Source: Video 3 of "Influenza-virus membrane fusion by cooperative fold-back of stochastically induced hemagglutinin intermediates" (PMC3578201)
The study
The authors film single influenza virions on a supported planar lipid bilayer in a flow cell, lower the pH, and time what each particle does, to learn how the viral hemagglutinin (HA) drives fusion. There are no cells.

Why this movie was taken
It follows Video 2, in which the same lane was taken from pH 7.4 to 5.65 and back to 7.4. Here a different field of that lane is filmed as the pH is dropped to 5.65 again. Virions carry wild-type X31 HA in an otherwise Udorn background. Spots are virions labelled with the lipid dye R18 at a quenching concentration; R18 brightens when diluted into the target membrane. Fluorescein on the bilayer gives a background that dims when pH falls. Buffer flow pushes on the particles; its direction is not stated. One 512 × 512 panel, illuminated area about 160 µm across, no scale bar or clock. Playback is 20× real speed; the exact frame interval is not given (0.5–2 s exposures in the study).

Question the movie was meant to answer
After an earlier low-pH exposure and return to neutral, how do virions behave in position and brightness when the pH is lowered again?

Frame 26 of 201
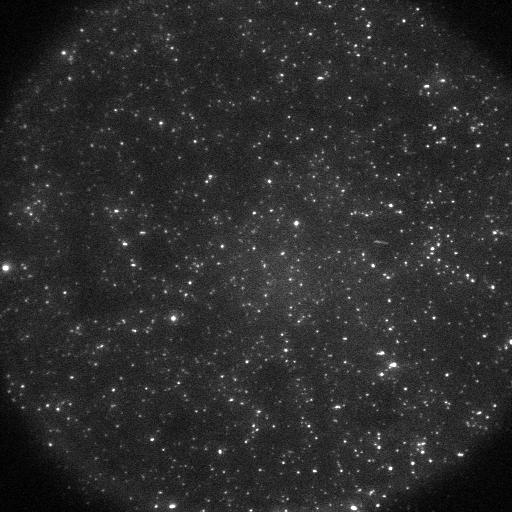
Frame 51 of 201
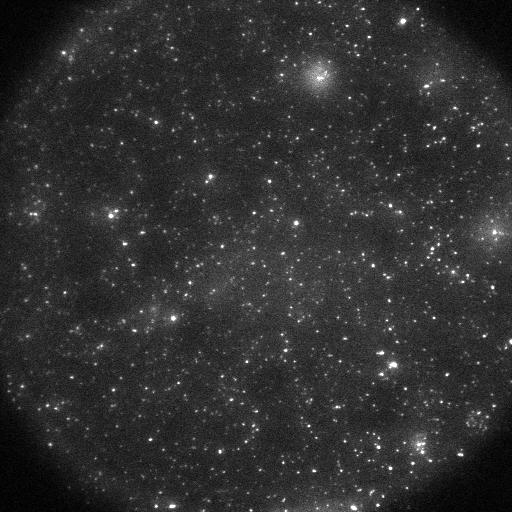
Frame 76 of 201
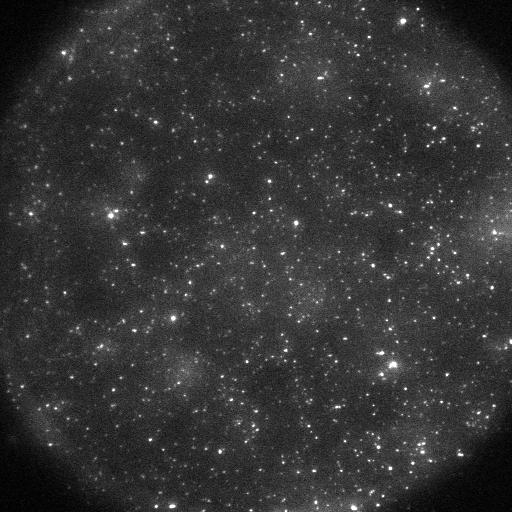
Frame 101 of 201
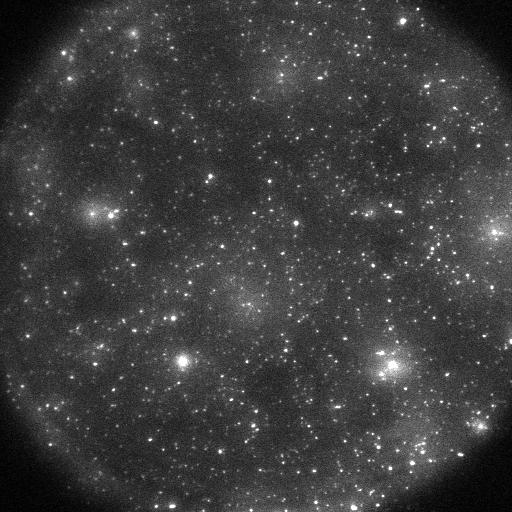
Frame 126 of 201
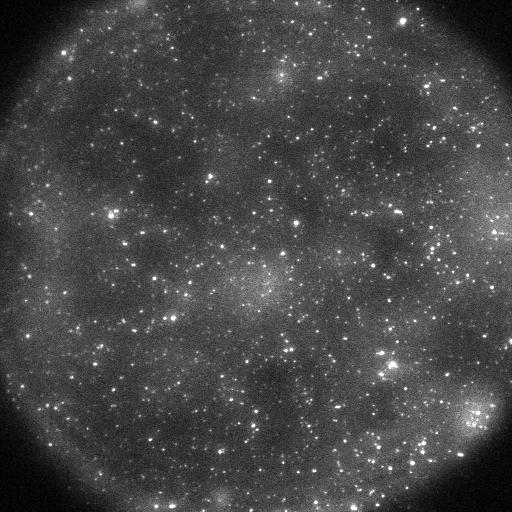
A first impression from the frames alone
Virions stay held through a second acid pulse, and holding is separate from fusing. My tracking gives about 84% of the brighter frame-1 particles still at their sites at frame 26 and 79% at frame 201. Only a few per cent move as acid arrives, against roughly a third in the first drop (Video 2). Yet only about 90 clear R18 bursts come from about 900 particles. From other work, inserted HA2 fusion peptides can anchor a virion before fold-back. Probably some anchoring made in the first exposure outlasts the return to neutral pH, so insertion would be hard to reverse while fold-back still needs acid. Strong receptor binding and earlier loss of weakly held virions are alternatives.

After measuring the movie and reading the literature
Acid-anchored flu virions stay put; fusion timing restarts
Flu particles exposed once to acid mostly stay fixed to the membrane when acid returns, as the authors already report; in the one field filmed, fusion then began only after a new delay, which might mean that earlier progress was not kept.

The source paper already makes this finding; the cause of the hold is not tested by any movie.

Influenza virions on a ganglioside-bearing bilayer slide under flow when acid first arrives, then stop, then release dye. Video 3 asks what happens when acid returns after a neutral rest.

The holding is seen. There is no drift or duplicated frame. Of 534 frame-1 spots, 82% are in place at frame 26, or 89% of the 234 brightest, with 5-8% expected by chance. Across acid arrival 10-17% leave. On first acid, 63-67% leave in Video 2 and 28-45% in Video 10. After settling, Video 2 keeps 90-92% to the end at neutral pH. The first reader understated first-acid movement and somewhat understated second-acid movement. Neutral holding alone proves little: virions never acidified hold 82-86% (Video 9), and Udorn virions hold without an earlier pulse (Video 4). Spot counts do not suggest washing away.

Holding is separable from bursting. Of 401 held sites, 55 gave a matched burst, a lower count because many bursts could not be assigned (68 of 141 could). Bursts nearly stop after neutralisation in Video 2 and occur again in acid in Video 3. Some acid-dependent step therefore remains; that it is fold-back is not shown, and the authors argue for further peptide release.

The authors state that arrest is irreversible, that fewer virions move in Video 3, and that pre-arrested virions go on to hemifuse. All nine figure files were opened and none plots the second pulse.

One thing was not found there. Video 2 had 41 bursts in its last 40 s of acid, Video 3 only 2 of 171 in its first 40 s, and 1 of 68 at held sites. Pasted bursts were recovered in 96 of 105 trials, so low sensitivity is not the reason. If earlier insertions counted, the paper's lattice rule predicts 6-21% there. Perhaps enough HAs stay inserted to anchor while others are lost.

Three results limit this. At 1 s rather than the inferred 2 s per frame, 16 of 171 bursts fall in that window and slow carry-over survives. Video 3 is slower overall than the published single-drop rate, so a lower effective acidity or HA inactivation may contribute. It is one pair of fields with different light and flow histories. Reversible HA stages are reported, but the key paper could not be opened.

Following one field through acid, neutral rests of different length, and second acid would decide it: kept progress predicts immediate bursts; lost progress predicts a lag that grows with rest.

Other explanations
(1) Receptor binding alone. For: Video 9 holding. Against: before acid exposure such virions slide in acid (Videos 2, 10). About 10%.
(2) Loss of weakly held virions. For: a different field. Against: Video 2 spot counts 589 at frame 1 and 618 at frame 201; Video 3 starts at 534. About 5-10%.
(3) Immobile from defects: the paper puts this at about 20% and 15-30% between experiments; explains a minority.
(4) Drift, splice or display artefact: excluded.
Rivals to the timing restart, none excluded: Video 3 recorded at a shorter interval; slower or higher final pH (fluorescein falls over 3-4 frames in both, a check, but does not fix the final pH); field differences; illumination of only the Video 2 field during first acid; flow stop during the rise of Video 2 bursts; loss of the fastest virions; HA inactivation in the neutral wait of unknown length. In my lattice simulation, 50-75% unproductive HAs with earlier insertions kept still predict early bursts, so inactivation of unused HAs alone does not remove the problem.

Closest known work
PMC3578201 (source, opened): same movie, same claim of irreversible arrest and later hemifusion. Left as new: only the counts and the second-pulse lag, which is tentative. PMC4755761 (Ivanovic and Harrison 2015, passages opened): more than half of HAs unproductive, irreversible inactivation competes with insertion; could explain slower second fusion; no interrupted acid in the passages read. PMC8718792 (review, passages opened): cites Leikina 2002 and Das 2018 for reversible HA intermediates; not re-acidified arrested virions. PMC131056 (Leikina 2002): tried, not in the open collection, so the likeliest precedent for a reset is unread. PMC9388137 (HA0 reversible changes): search abstract only, not opened.

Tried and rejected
Against my timing reading: (a) at 1 s per frame, 16 of 171 bursts fall within 40 s and carry-over at 6-10% is not rejected (binomial 0.97, 0.45); my earlier statement that the lag needs no interval was too strong and is withdrawn; (b) Video 3 fits a slower rate (k about 0.009/s at the loosest threshold) than the published 0.015, so even a fresh population at the published rate fits poorly (KS p 3e-7): the field is slower overall, not simply reset; (c) only 68 of 141 bursts lie at held sites; (d) half of the Video 2 acid period was under stopped flow.
Step-to-step matching mixed motion with detection flicker; fixed windows were used. Raw temporal peaks were rejected because negative peaks were nearly as many; a halo was required, and Video 9 then gave 6 events. Background slopes (0.63 v 0.06 per frame) agree but are mixed with fluorescein. Burst timing did not differ between halves of the Video 3 field (medians 114-120). The 2 s interval is inferred from the Video 2 stop time and playback rate. Searches found no interrupted-acid single-virion work.

